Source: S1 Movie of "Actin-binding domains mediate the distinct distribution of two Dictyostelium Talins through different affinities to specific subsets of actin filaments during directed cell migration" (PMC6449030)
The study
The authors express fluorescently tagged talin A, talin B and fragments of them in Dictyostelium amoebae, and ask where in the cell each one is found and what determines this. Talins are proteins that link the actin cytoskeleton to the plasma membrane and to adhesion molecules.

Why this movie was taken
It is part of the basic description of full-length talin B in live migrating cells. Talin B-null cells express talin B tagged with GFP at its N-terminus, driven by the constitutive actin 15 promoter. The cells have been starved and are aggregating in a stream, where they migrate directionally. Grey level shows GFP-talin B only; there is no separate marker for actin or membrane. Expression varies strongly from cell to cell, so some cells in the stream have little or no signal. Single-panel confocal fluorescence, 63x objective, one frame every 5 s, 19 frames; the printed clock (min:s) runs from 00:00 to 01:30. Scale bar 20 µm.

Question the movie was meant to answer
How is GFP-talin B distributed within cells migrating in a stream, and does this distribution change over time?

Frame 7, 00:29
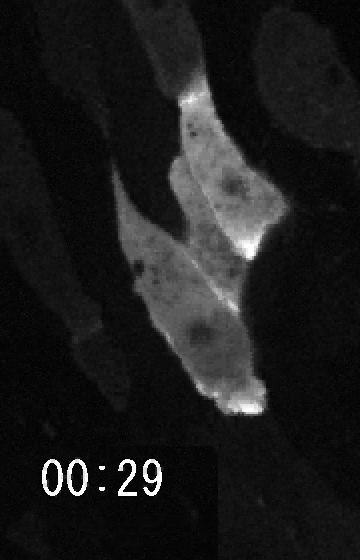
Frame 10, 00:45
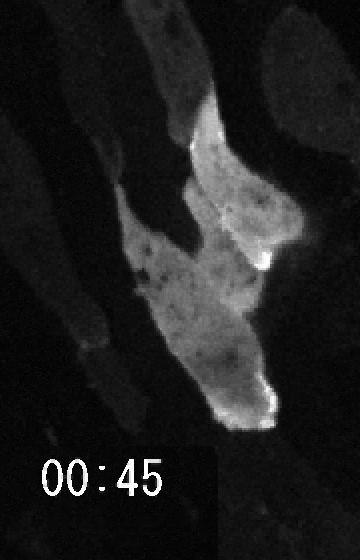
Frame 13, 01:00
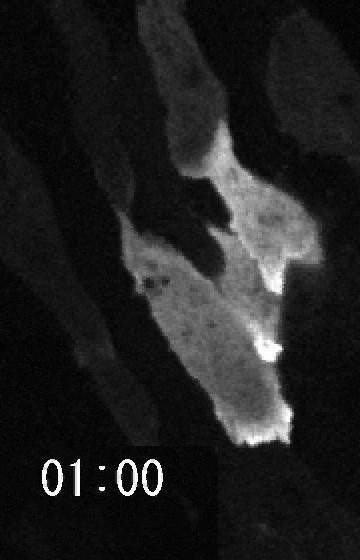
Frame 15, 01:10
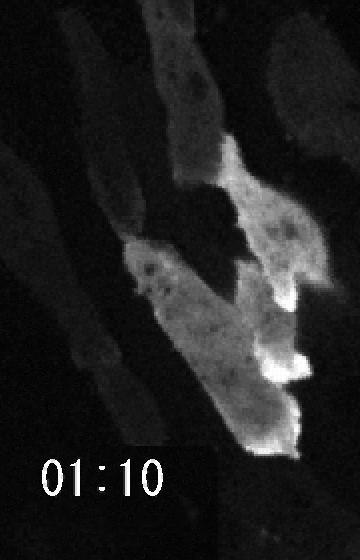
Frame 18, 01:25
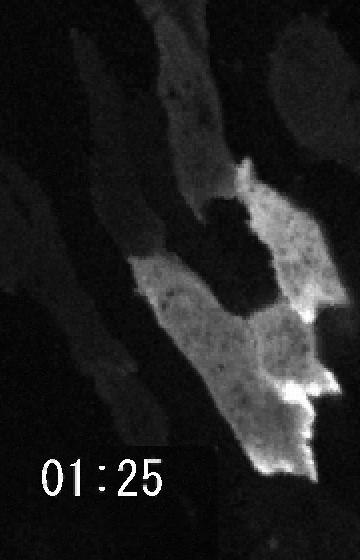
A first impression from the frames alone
One cell keeps two projections for about a minute, and only one is loaded with talin B. Frames: from 00:29 the uppermost cell holds a side lobe that points, rounds and points again (sharp at 01:10-01:25) with signal near body level, while the cap beside it stays bright and advances. Known: both projections draw on one cytosolic talin B pool. Inference: something local, such as actin network type, PI lipid or Ras state, or adhesion to the neighbour, selects which projection recruits talin B. The lobe could be a bleb, a thin lamella off the focal plane, or a stretched corner rather than an active pseudopod. The blurred lobe edge at 00:45-01:00 makes focus a real concern, but the edge is sharper later and is still not enriched.

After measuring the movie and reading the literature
Two projections, one cell, talin B in one
In one crawling amoeba, talin B fills the leading tip but not the tip of a side lobe next to it for about a minute; the lobe may be a passively carried corner or partly out of focus, and two other cells in the same movie loaded both of their front corners.

Two tests that would settle this cannot be run here: an actin marker at the lobe and a z-stack through it. What follows is therefore a confirmed picture without a shown cause.

The picture: in the uppermost bright cell, the tip of a side lobe stays at body brightness while the cap beside it is loaded with talin B. This holds in 13 of 13 frames from 00:29 to 01:30: lobe rim 0.89 ± 0.09 of body (range 0.69-1.00), plain flank 0.97, cap 1.30-1.83 by the same rule. A second contour measure agrees. The corner is unloaded from the first frame, and the talin B band reaches from the cap into the lobe's base, so only the tip is poor.

It is one case. Of three bright cells with two front corners, the other two load both: the middle cell in 5 of 5 frames and the leading cell in 8 of 8. Unequal loading is thus 1 of 3, and the middle cell's free spike shows that touching a bright neighbour is not required.

Is the lobe an active pseudopod? The measurements conflict. After 00:29 it travels 11.9 µm against 9.8 for the cap and gains 1-2 µm on the nucleus, yet over the whole movie it gains nothing (7.0 to 6.6 µm). I lean towards a corner carried with the body, the cap being the one active front (about 0.45). That fits the paper's view that actin amount largely places talin B, and its finding of flat talin B in a lobe drawn into a pipette.

Focus is the strongest rival (about 0.35), and a check made for it went against the in-plane reading. The lobe's forward edge has a faint shelf, 1.8 µm from 85 to 25 counts against 0.7 µm on the same cell's flank, and it persists in the late frames that looked sharp. Light ahead of the lobe also exceeds predicted blur. A dim neighbour could produce the same shelf. An extending projection that truly does not recruit talin B is the new reading, and the least supported of the three (about 0.15).

The paper prints what appears to be this cell in Fig 1Bb with the dim lobe visible, and describes only leading-edge enrichment. The other four movies carry fragments and cannot test it. One dominant actin-rich front among several Ras patches is already known in Dictyostelium. What is left is a small measured detail with a likely ordinary explanation.

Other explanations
1. Out-of-plane edge: the lobe slopes out of the confocal plane, and a talin B-rich rim could lie above or below. For: faint shelf at its forward edge, 18 against 7 px on the flank, still present in frames 16-19, so the first reader's defence that the edge becomes sharp is weakened; unexplained light near the tip, clearest in frames 9-15 and 18. Against: the steep part of the edge is about as steep as the flank in most frames, and a dim neighbour or the raised background on that side could make the shelf; weaker residue lies along other edges there. About 0.35.
2. An actively extending pseudopod or bleb that does not recruit talin B. For: +1 to +2 µm relative to the nucleus after frame 7. Against: no net gain over the whole movie; 2 of 3 forked cells load both corners; no actin or membrane marker. About 0.15.
3. Contact with a neighbour selects the loaded projection. Against as a general rule: the middle cell's spike, away from bright neighbours, is loaded in 5 of 5 frames; the vegetative cell in Fig 1Ba loads two free edges. Unlabelled neighbours could touch unseen. About 0.05.
4. Bleaching, saturation or display artefact: rejected, since both tips are in the same cell and frame and saturation lowers the contrast.

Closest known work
PMC6449030 (source, opened): nearest. Same cell shown unremarked in Fig 1Bb; talin B at actin-rich leading edges and not in aspirated lobes. Left as new: only the measured comparison of two tips in one streaming cell, 1 case.
PMC7465517 (opened, passages): several Ras-GTP patches but usually one F-actin-rich extending pseudopod. Same: one front dominates. Differs: not talin B, not streams.
PMC4861126 (opened, passages): GFP-TalB in membrane cups even when it cannot bind Rap1. Differs: no forked fronts.
PMC5800805 (opened, passages): Arp2/3 and formins not enriched where blebs occur. Bears only on the bleb rival.
PMC12699424 (talin A and blebs) and PMC13012077 (local Ras/actin signalling in single pseudopods): not opened, search result only.

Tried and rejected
Blur model ahead of the lobe: excess found, but also weaker residue at other edges, so it does not decide. Edge-width control on the third cell's left flank gave 3.5 px but sits on a darker background and reads 17 px in frames 1-4, so only the same-cell flank is used. Automatic lobe tip fails in frame 5 and is off by several pixels elsewhere. Lobe "inner" value dropped because it includes the bright notch band. Contact selection tested and not supported as a general rule. Fragment movies cannot test full-length talin B.

